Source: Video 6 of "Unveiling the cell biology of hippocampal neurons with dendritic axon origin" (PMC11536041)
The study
The authors use dissociated rat hippocampal neurons to compare cells whose axon emerges from a dendrite (axon-carrying-dendrite, AcD, neurons) with cells whose axon emerges from the soma (nonAcD), including the axon initial segment (AIS). The stem dendrite is the root shared by the axon and the AcD.

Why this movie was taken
It is part of the tests of vesicle trafficking. Neurons express EGFP-Rab3A (AAV, synapsin promoter), a marker of presynaptic vesicles, and were imaged live at 7 days in vitro by spinning-disc confocal. The display is greyscale and looks inverted (darker = more EGFP). Left (A): AcD neuron; right (B): nonAcD neuron. Arrowheads: black, AIS; pink, stem dendrite; cyan, regular somatic dendrite. The AIS was identified by live neurofascin labelling, not shown here. According to the methods, vesicles already in the AIS, stem dendrite and regular dendrite were photobleached (405 nm, 5 s) before recording, so that newly arriving ones could be seen. Acquired at five frames per second for 2 min; printed clock 00:00 to 01:59 (apparently min:s); the file has 240 frames, so it may be subsampled. Scale bar 10 µm.

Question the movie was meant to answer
How do EGFP-Rab3A vesicles behave in the marked regions, and does this differ between the two cells?

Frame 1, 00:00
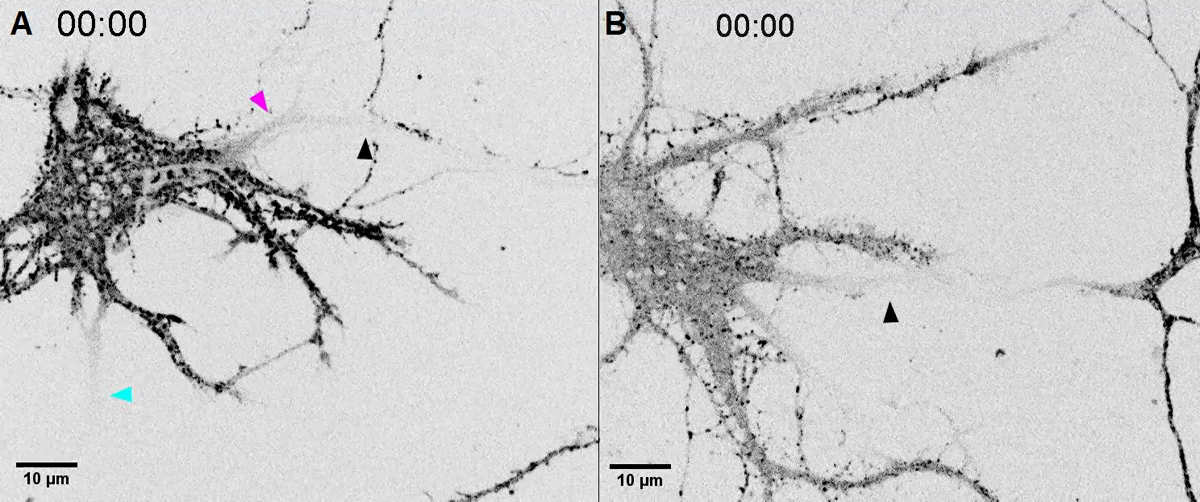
These two neurons are sorting presynaptic cargo between axon and dendrites. Rab3A is a small GTPase that, when GTP-bound, sits on synaptic and dense-core vesicles and their precursors. Other work shows that Rab3, the adaptor MADD and kinesin-3 motors (KIF1A/KIF1Bβ) form the complex that carries synaptic vesicle precursors outward (PMC10959120) along microtubules, which are uniformly plus-end-out in axons but mixed in dendrites, and that the AIS, with its ankyrin-G and actin scaffold, helps filter what enters the axon. In the nonAcD cell, carriers pass from soma straight into the AIS; in the AcD cell, they must first travel through the stem dendrite. The experiment asks whether that route changes their traffic.

At the start, the AcD soma and several unmarked dendrites are packed with EGFP-Rab3A puncta, while the stem dendrite, AIS and marked regular dendrite are pale and nearly free of them. The nonAcD AIS is similarly pale between its soma and a brighter region further along. That emptiness is what bleaching predicts, so it does not mean these regions lack vesicles. The nonAcD soma carries only about 60% of the AcD soma's mean signal, but relative to that signal it is about as grainy, so the cells may differ in expression or thickness rather than in how much Rab3A is on membranes. Pale round areas in both somata are probably organelles that exclude Rab3A. One frame cannot show movement, but both somata hold labelled Rab3A that could supply new carriers.

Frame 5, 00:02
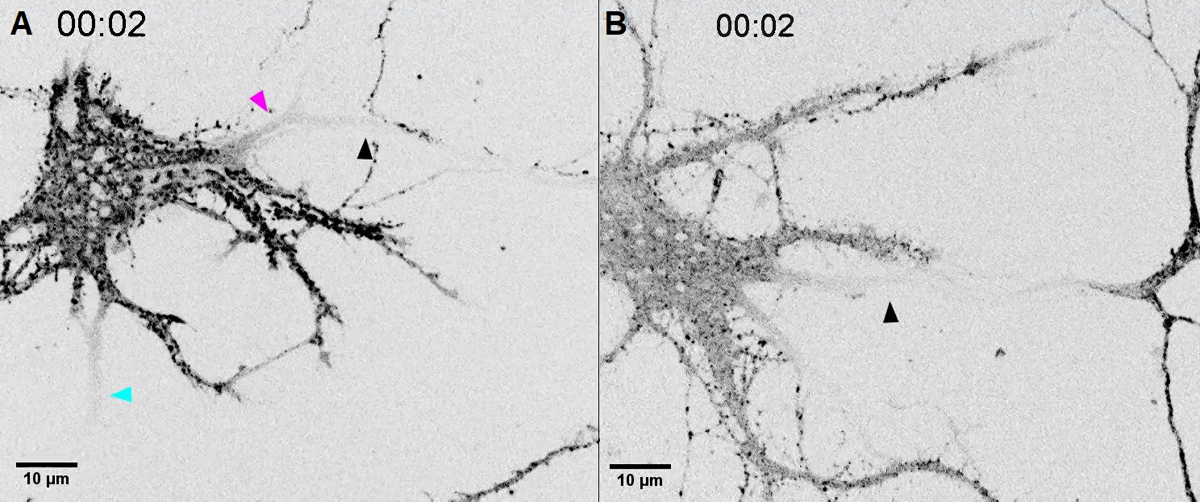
Soluble Rab3A is probably starting to refill the bleached processes ahead of any vesicles, and the marked regular dendrite of the AcD neuron shows it first. Over these two seconds its faint, smooth EGFP-Rab3A haze strengthens slightly, and the AcD AIS may gain a trace. The stem dendrite already holds some haze, strongest near its root, and does not visibly gain more yet. The nonAcD AIS and a pale, unmarked dendrite beside it also stay about as they were. A smooth rise without puncta points to diffusion rather than motor transport: from other work, GDI returns GDP-bound Rab3A from membranes to the cytosol (PMC10959120), and a protein that size can spread several micrometres in this time. Because the first clear gain is in a dendrite, it says little about axonal sorting.

I see no distinct carrier crossing a bleached stretch in either cell. That is not evidence of a block, since kinesin-3 cargo moving at 1–2 µm/s would cover only about 2–4 µm. Most puncta in the unbleached dendrites stay put, probably paused or tethered.

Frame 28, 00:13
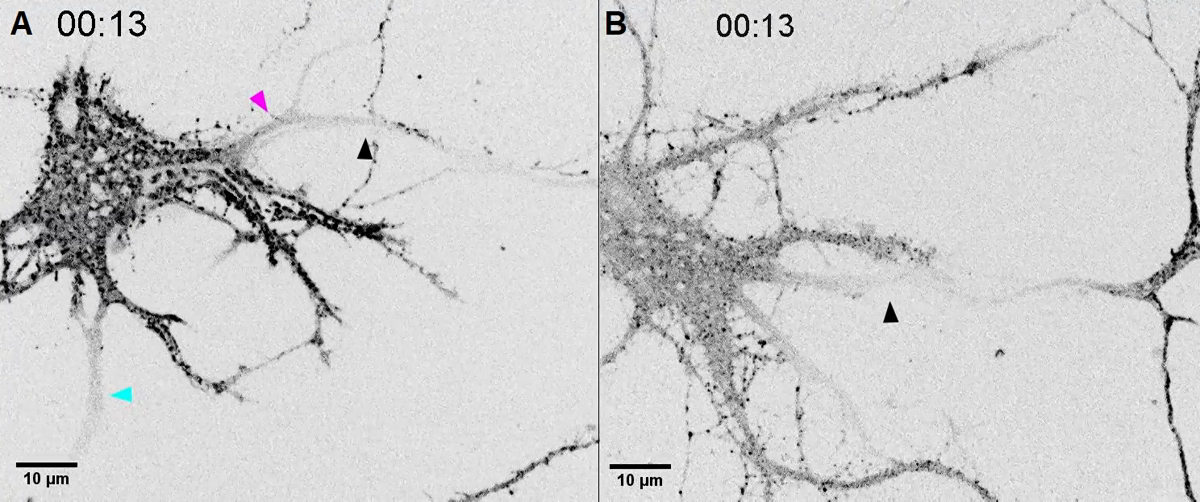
The AcD neuron sends a first Rab3A carrier out of the packed root into its bleached stem dendrite. A distinct punctum leaves the root at about 00:03 and advances roughly 4 µm outward by about 00:12, in short steps separated by stops, at about 0.4 µm/s overall. That stop-and-go progress fits a motor-driven vesicle that keeps stalling, for example at microtubule ends, where GFP::RAB-3 vesicles pause in C. elegans axons (PMC7873188). The rest of the packed puncta still end at about the same place, so vesicles leave one at a time rather than as a group.

Soluble Rab3A spreads ahead of this carrier. Smooth haze deepens along the AcD stem dendrite, AIS and marked regular dendrite, and reaches into the AcD branch beyond the fork; the haze roughly doubles in the AIS and regular dendrite. In the nonAcD cell, the part of the AIS nearest the soma and the bleached neighbouring dendrite gain only slightly. This graded outward filling supports diffusion, with no sign that the AIS stops the soluble protein.

I see no clear run across the nonAcD AIS, and no outward carrier in the marked regular dendrite. Puncta just past the AcD AIS largely hold their places.

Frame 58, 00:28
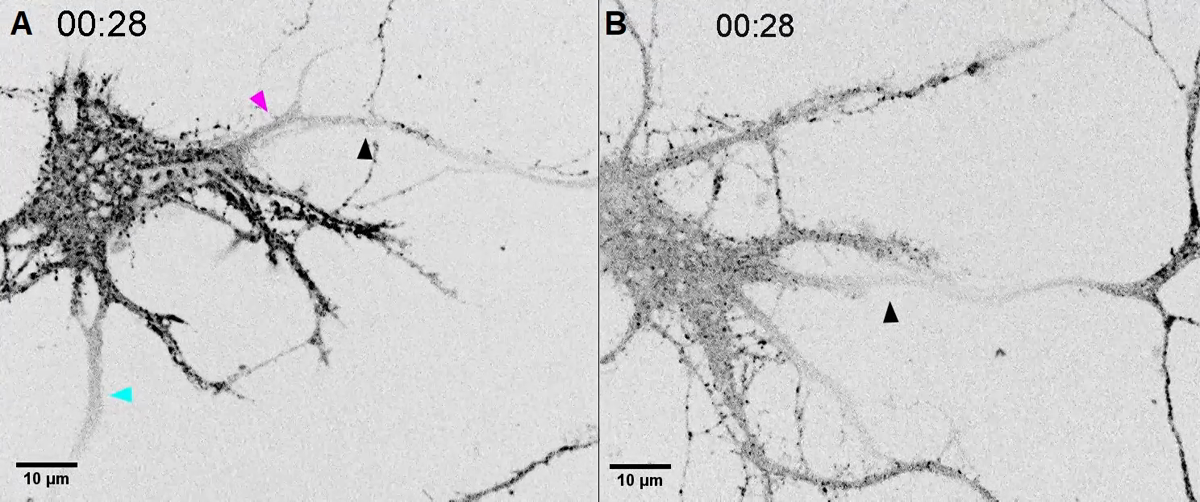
The AcD neuron delivers its first Rab3A carrier through the stem dendrite, past the fork and into the axonal route. After waiting in the stem until about 00:15, the punctum runs outward at about 1.5 µm/s, passes the fork near 00:19 and pauses about 2 µm into the AIS at about 00:21. Its position can be followed step by step, so this is directed outward movement at a speed expected of kinesin-3. It turns into the AIS rather than the AcD branch. It then probably continues: a fainter trace leads on along the AIS from about 00:23, and a punctum approaches the AIS marker at 00:27, although the link between them is weak.

Beyond the AIS, one faint punctum moves outward and another, further out, drifts a few micrometres back toward the soma, so traffic in the distal axon is probably not all one way. The packed puncta at the stem's root still do not advance as a group.

In the nonAcD AIS, a faint punctum creeps outward short of the marker, much more slowly than the AcD run. I see no outward run in the marked regular dendrite, which fits preferential axonal delivery but is too little to establish it.

Soluble Rab3A keeps filling axonal and dendritic processes in both cells, now outlining the nonAcD AIS more continuously toward its brighter distal region.

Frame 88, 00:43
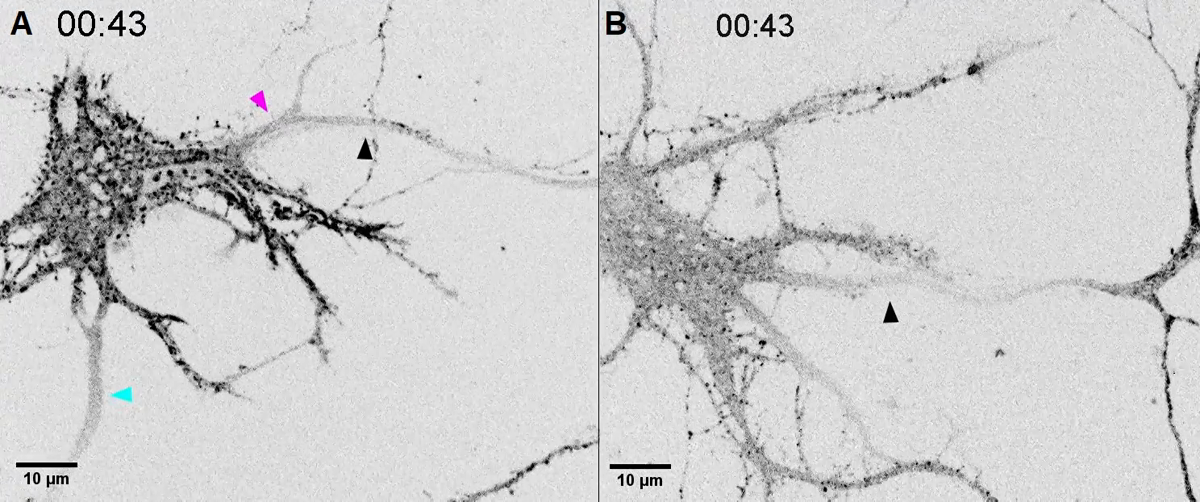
A Rab3A carrier comes to rest inside the AcD neuron's AIS. The punctum seen approaching the AIS marker slows, creeps about 1–2 µm further, and stops about 1 µm beyond the marker by about 00:33, where it stays. Other work shows that linking myosin-V to Rab3 vesicles immobilises them in the first part of the axon (PMC5581344), so actin-based capture is one possible cause; a microtubule end is another. A thin neurite crosses the axon here, so the punctum could also be resting near a contact.

In the nonAcD AIS, a faint punctum moves outward in short steps, covering only about 3 µm, and pauses a few micrometres short of the marker. Both cells therefore let Rab3A carriers into the AIS, and in both these carriers slow or stop there.

Large puncta lined up beside the AcD stem's root keep nearly the same spacing for 15 s, while finer puncta in the soma rearrange. The larger ones are probably tethered, long-paused, or larger Rab3A-positive organelles. I see no outward run in the regular dendrite.

Soluble Rab3A still spreads: haze deepens modestly in the AcD stem dendrite, AIS and regular dendrite, and more clearly, for its level, further down the axon.

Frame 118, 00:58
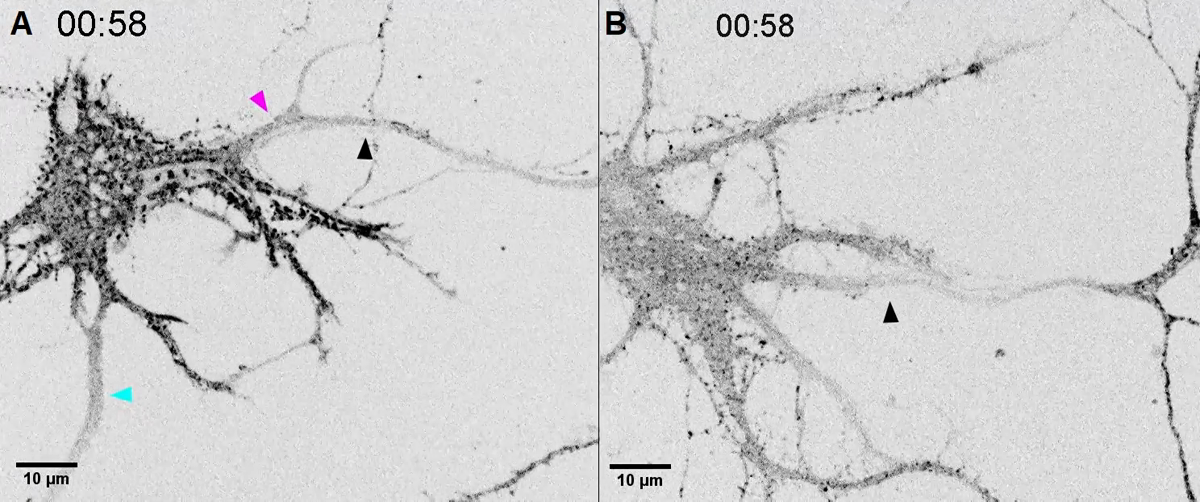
The AcD neuron launches a second Rab3A carrier down the axonal route. It leaves the packed root at about 00:48, crosses the stem dendrite at about 1.5 µm/s, and reaches the fork at about 00:57. By 00:58 it sits just past the fork, on the AIS side rather than in the AcD branch. The repeat makes it unlikely that the first passage was a chance movement. The earlier carrier remains parked beside the AIS marker, so one part of the AIS can hold a vesicle while another is being crossed.

The nonAcD neuron also starts a run: a punctum near the soma moves outward at about 1 µm/s into its AIS from about 00:54. Another, paused a few micrometres short of the marker, has not moved since about 00:45. Past the marker, a faint punctum is advancing along the axon. Moving and paused carriers thus coexist in both AISs.

The large puncta beside the AcD root keep their spacing for another 15 s, strengthening the case that they are anchored or long-paused. Soluble Rab3A rises more slowly in the AIS and marked regular dendrite, as expected as gradients flatten, and I see no directed run in that dendrite.

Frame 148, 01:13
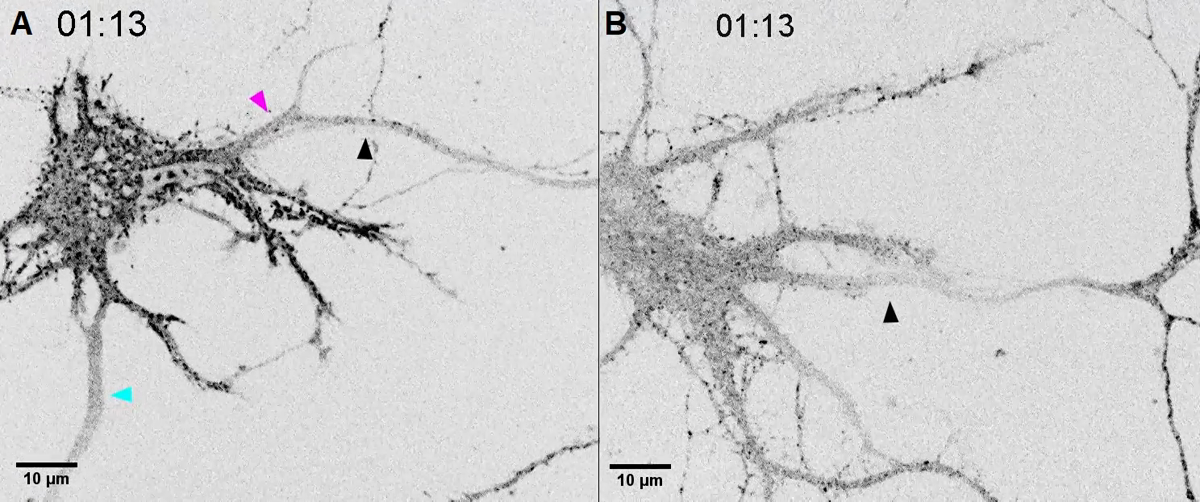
Rab3A traffic along the AcD axonal route is picking up. The second carrier pauses twice just past the fork, then runs on at about 1.2 µm/s from 01:06 to 01:12, closing on the vesicle still parked at the AIS marker. Another punctum probably follows from the stem toward the fork, and one more leaves the root at about 01:10 at roughly 2 µm/s. Carriers thus enter the stem repeatedly and pass through it, which explains why the stem does not fill with lasting puncta despite active delivery.

The nonAcD neuron delivers too. The carrier that set out near 00:54 reaches the middle of the proximal AIS and pauses at about 01:07, and a fresh one leaves the soma at about 01:10 at about 1 µm/s. Beyond the marker, a punctum that has already cleared the AIS arrives and stops. The carrier parked short of the marker since about 00:45 has gone from its resting place by about 01:09.

In the regular dendrite, a faint trace suggests a short outward movement near 01:10, but it is at the limit of detection. The soluble haze is levelling off in the stem and regular dendrite and still rising in the distal AcD axon. The large puncta beside the root keep their order and spacing.

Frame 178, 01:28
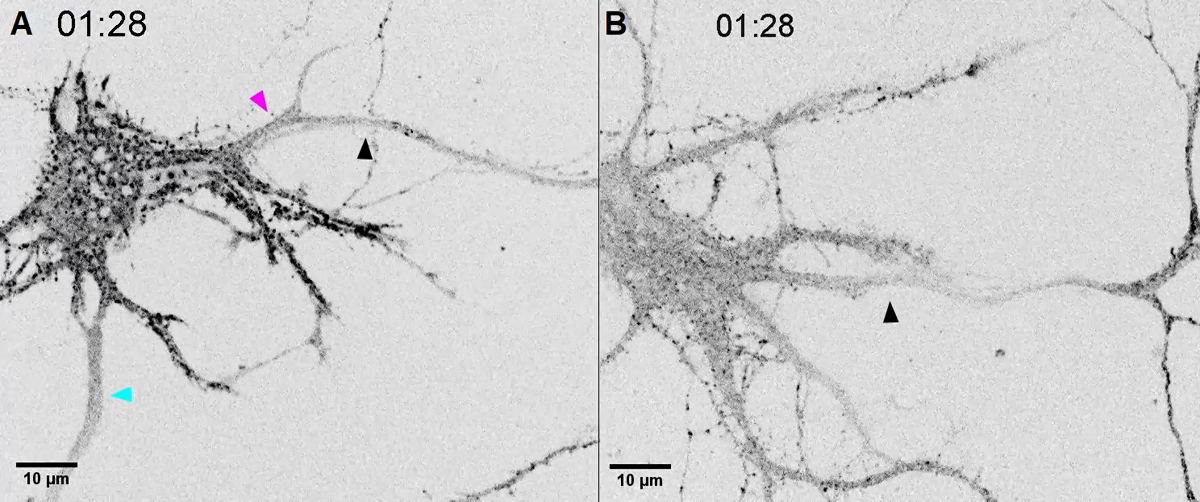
The AcD neuron moves a Rab3A carrier through the stem dendrite and most of the AIS in about ten seconds. The vesicle that left the root at about 01:10 covers roughly 20 µm by 01:20, at about 2 µm/s, passing the fork into the AIS without a long stop. At about 01:23 the vesicle parked beside the AIS marker, still for about 50 s, starts moving again and runs outward. A pause in the AIS is therefore reversible, not a terminal rejection. These arrivals join the cluster of puncta just past the AIS, which now stands out more.

The nonAcD neuron also passes a carrier through its AIS. A punctum paused short of the marker resumes at about 01:15, travels about 8 µm at about 1 µm/s, crosses the marker, and stops just beyond it at about 01:23. Further along, the punctum parked past the AIS moves on at about 01:18. Axonal entry is thus visible in both cells.

The regular dendrite differs in kind: one punctum between its root and marker starts to shift slowly back toward the soma, at about 0.3 µm/s. I see no vesicle running outward past its marker, and none entering the AcD branch. The large puncta beside the stem's root keep their order, now for at least a minute.

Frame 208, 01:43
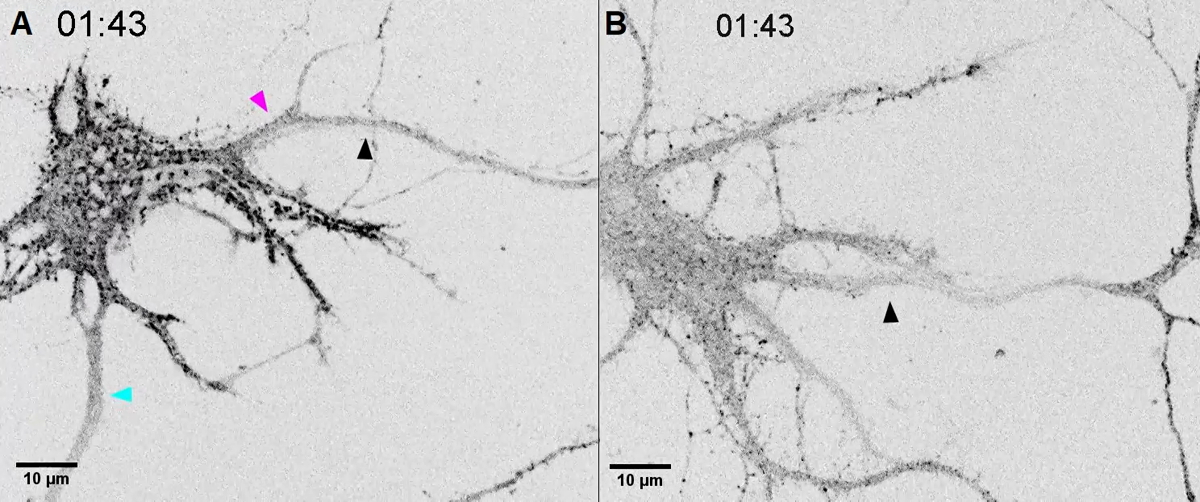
The AcD axon now carries a burst of Rab3A vesicles away from the AIS. From about 01:30, four puncta leave the cluster just past the AIS one after another and run outward. The fastest keeps about 2 µm/s for over ten seconds and nears the edge of view at 01:43; others move at 1–1.5 µm/s, and one stops on the way. The first is probably the vesicle released from its long stop at the AIS marker. Once past the AIS, carriers make longer uninterrupted runs than in the stem, although with so few this could be chance. Departures also explain why the cluster just past the AIS thins.

The nonAcD neuron is quieter. The punctum just beyond its marker stays parked until about 01:42, others shift by a micrometre or less, and near the soma one slips back about 1.5 µm, so its movements are not all outward.

In the marked regular dendrite the one clear punctum finishes its slow retreat toward the soma and then holds. I see no further clear run through the AcD stem dendrite, whose packed root still does not advance as a group. The soluble haze is nearly level in the stem and regular dendrite. Large puncta beside the root keep their order while finer ones rearrange.

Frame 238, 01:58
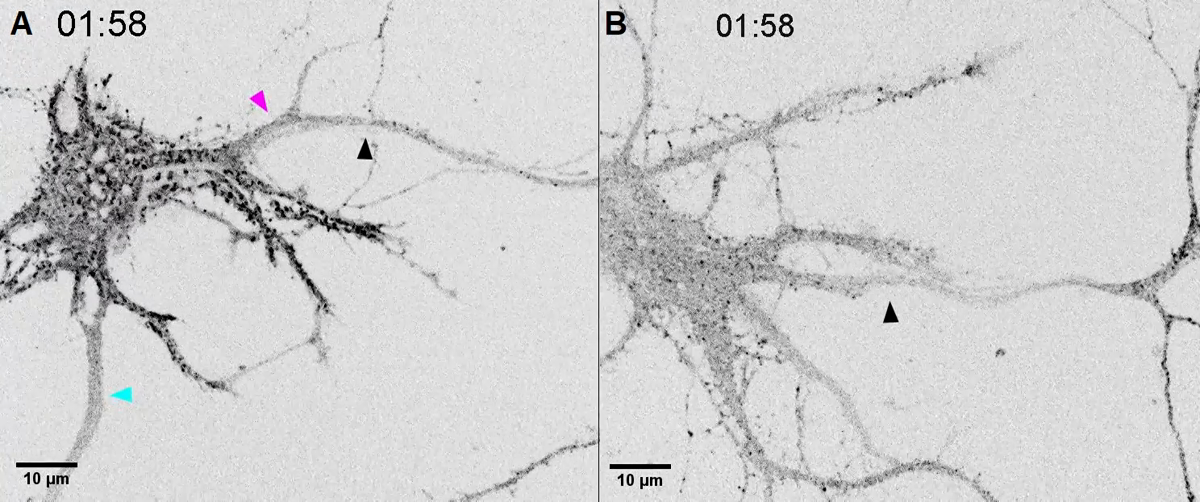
Rab3A vesicles keep moving down the AcD axon while the stem dendrite and AIS behind them are quiet. The slower members of the outgoing group continue through the distal axon in steps, and one that stopped moves on at about 01:50; by 01:58 two distinct puncta lie far beyond the AIS. The packed puncta still end at the stem's root, so what reaches the axon comes as individual carriers rather than a shift of the whole pool. The large puncta beside the root hold their order, now for about 90 s, as finer somatic puncta change around them, so a tethered pool sits beside a mobile one.

In the nonAcD neuron, the punctum just past the marker stays put while another there steps outward by 2–4 µm between about 01:42 and 01:49. Several puncta now rest along its AIS, so carriers have entered but many have halted.

The stem dendrite, AIS and regular dendrite of the AcD neuron keep a nearly level soluble haze. Fine grain has built up in axonal and dendritic processes alike, so it cannot be taken as vesicle refilling. The regular dendrite still shows only its one clear punctum, now drifting slowly outward. The densely punctate state of the unbleached dendrites has not returned in any marked region, because carriers arrive few at a time and mostly pass through or pause.

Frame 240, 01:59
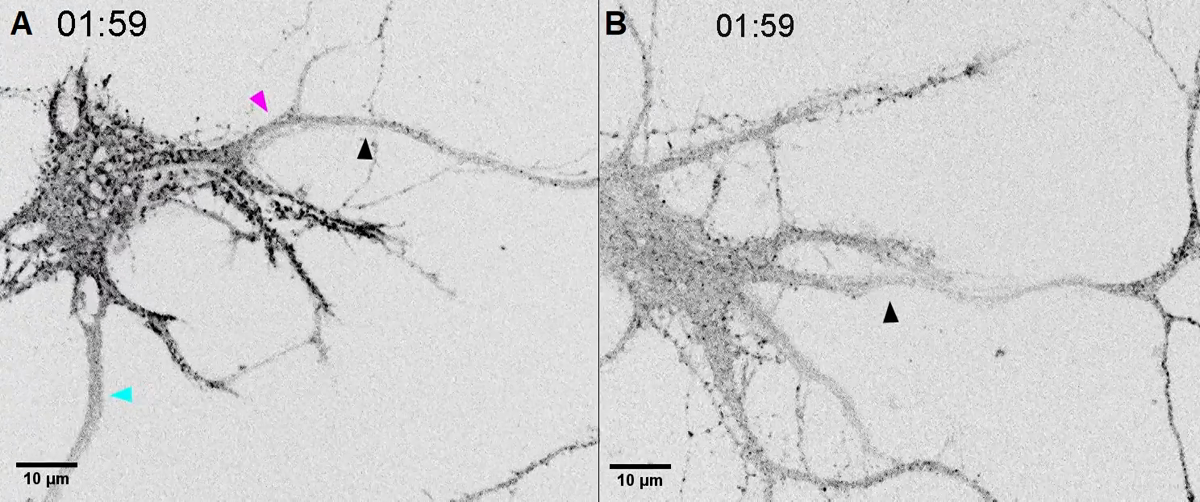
Neither neuron visibly changes its Rab3A distribution in this last second. The AcD stem dendrite, AIS and marked regular dendrite keep their smooth soluble haze, and the packed puncta still stop at the stem's root. The two puncta that reached the distal AcD axon stay there, and those resting along the nonAcD AIS hold their places. A running kinesin-3 cargo would cover only about 1–2 µm in this time, so the stillness says little about whether transport is active.

The large puncta beside the root hold their places, as they have for about 90 s, consistent with tethering or long pauses. Finer puncta in the AcD soma look slightly less distinct, but the change is no larger than earlier flicker.

The movie closes with soluble Rab3A having refilled axonal and dendritic processes alike, and with individual vesicles having been carried outward through the AIS in both cells, in the AcD neuron by way of the stem dendrite. No comparable outward run passed the marker of the regular dendrite. Whether the two axon origins differ in speed or number of carriers cannot be decided from one cell of each.

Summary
Neurons sort Rab3A vesicles into axons, by other work with kinesin-3 motors and the adaptor MADD (PMC10959120), while Rab3A off membranes diffuses freely. At 00:00 the bleached AcD stem dendrite, AIS and regular dendrite, and the nonAcD AIS, are pale, while the AcD soma and unbleached dendrites are packed with puncta. A smooth EGFP-Rab3A haze then refills these processes. It outlines them clearly by 00:28 and levels off near the soma after about 01:00, as expected of diffusing protein. Vesicles follow individually. In the AcD neuron one carrier crosses the stem dendrite and passes the fork into the AIS at 00:03–00:21, a second leaves the root at 00:48, and a third runs about 20 µm at about 2 µm/s from 01:10 to 01:20. A punctum parked near the AIS marker from 00:33 moves on at 01:23, and four run down the distal axon from about 01:30. In the nonAcD neuron carriers step into and through the AIS at about 1 µm/s between long pauses (00:54–01:23). The packed root never advances as a group, and large puncta beside it stay put.

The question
Vesicles in both cells enter the AIS and move mainly outward, in runs broken by pauses from seconds to tens of seconds. In the AcD neuron they use the stem dendrite as a passage: at least three pass the fork, all turn into the AIS, and none is seen entering the AcD branch. Runs there reach 1.2–2 µm/s (01:06–01:20). In the nonAcD AIS, clear runs are about 1 µm/s (00:54–00:58, 01:10–01:23), with one short retreat near the soma (01:30–01:35). In the regular dendrite I find only a borderline outward trace (01:10–01:17) and one punctum that shifts slowly toward the soma, then drifts (01:24–01:58). This supports selective axonal delivery by either route. The nonAcD carriers look slower and pause often, but that cell is dimmer, it has no marked dendrite, and there is one cell of each type, so a difference in traffic is not established. Kymographs from many cells at the full frame rate would be needed.

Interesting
First, unbleached AcD dendrites hold dense puncta of a presynaptic marker (00:00 to 01:59), yet no carrier runs outward past the regular dendrite's marker. In mature cultures, low-level synaptic vesicle proteins entered axons selectively and even moderate overexpression spilled them into dendrites (PMC9894587); overexpression could explain the puncta, as could dendritic secretory vesicles. The puncta are clear, their identity is not. Endogenously tagged Rab3A with synaptic and dense-core vesicle markers would test this.

Second, a punctum stops near the AcD AIS marker for about 50 s and then moves on (00:33 to 01:23), and nonAcD carriers also halt in the AIS. Microtubule ends stall RAB-3 vesicles in worms (PMC7873188), and myosin-V recruitment can immobilise Rab3 vesicles in the proximal axon (PMC5581344). A thin neurite crosses the AcD axon at this spot, so a contact could matter, or the punctum could belong to that neurite, though its tracked arrival and departure argue against this. I am fairly sure of the pause, not its cause. Labelling microtubule ends and actin, and inhibiting myosin-V, would help separate these.

Third, large puncta beside the stem's root hold their order while finer ones change (00:28 to 01:59). Lateral drift is far too small to explain this, and overall sharpness stays steady. They could be anchored vesicle clusters, endolysosomes or aggregates. I am fairly sure they stay, less so what they are. Organelle co-labelling and actin or microtubule disruption would help.

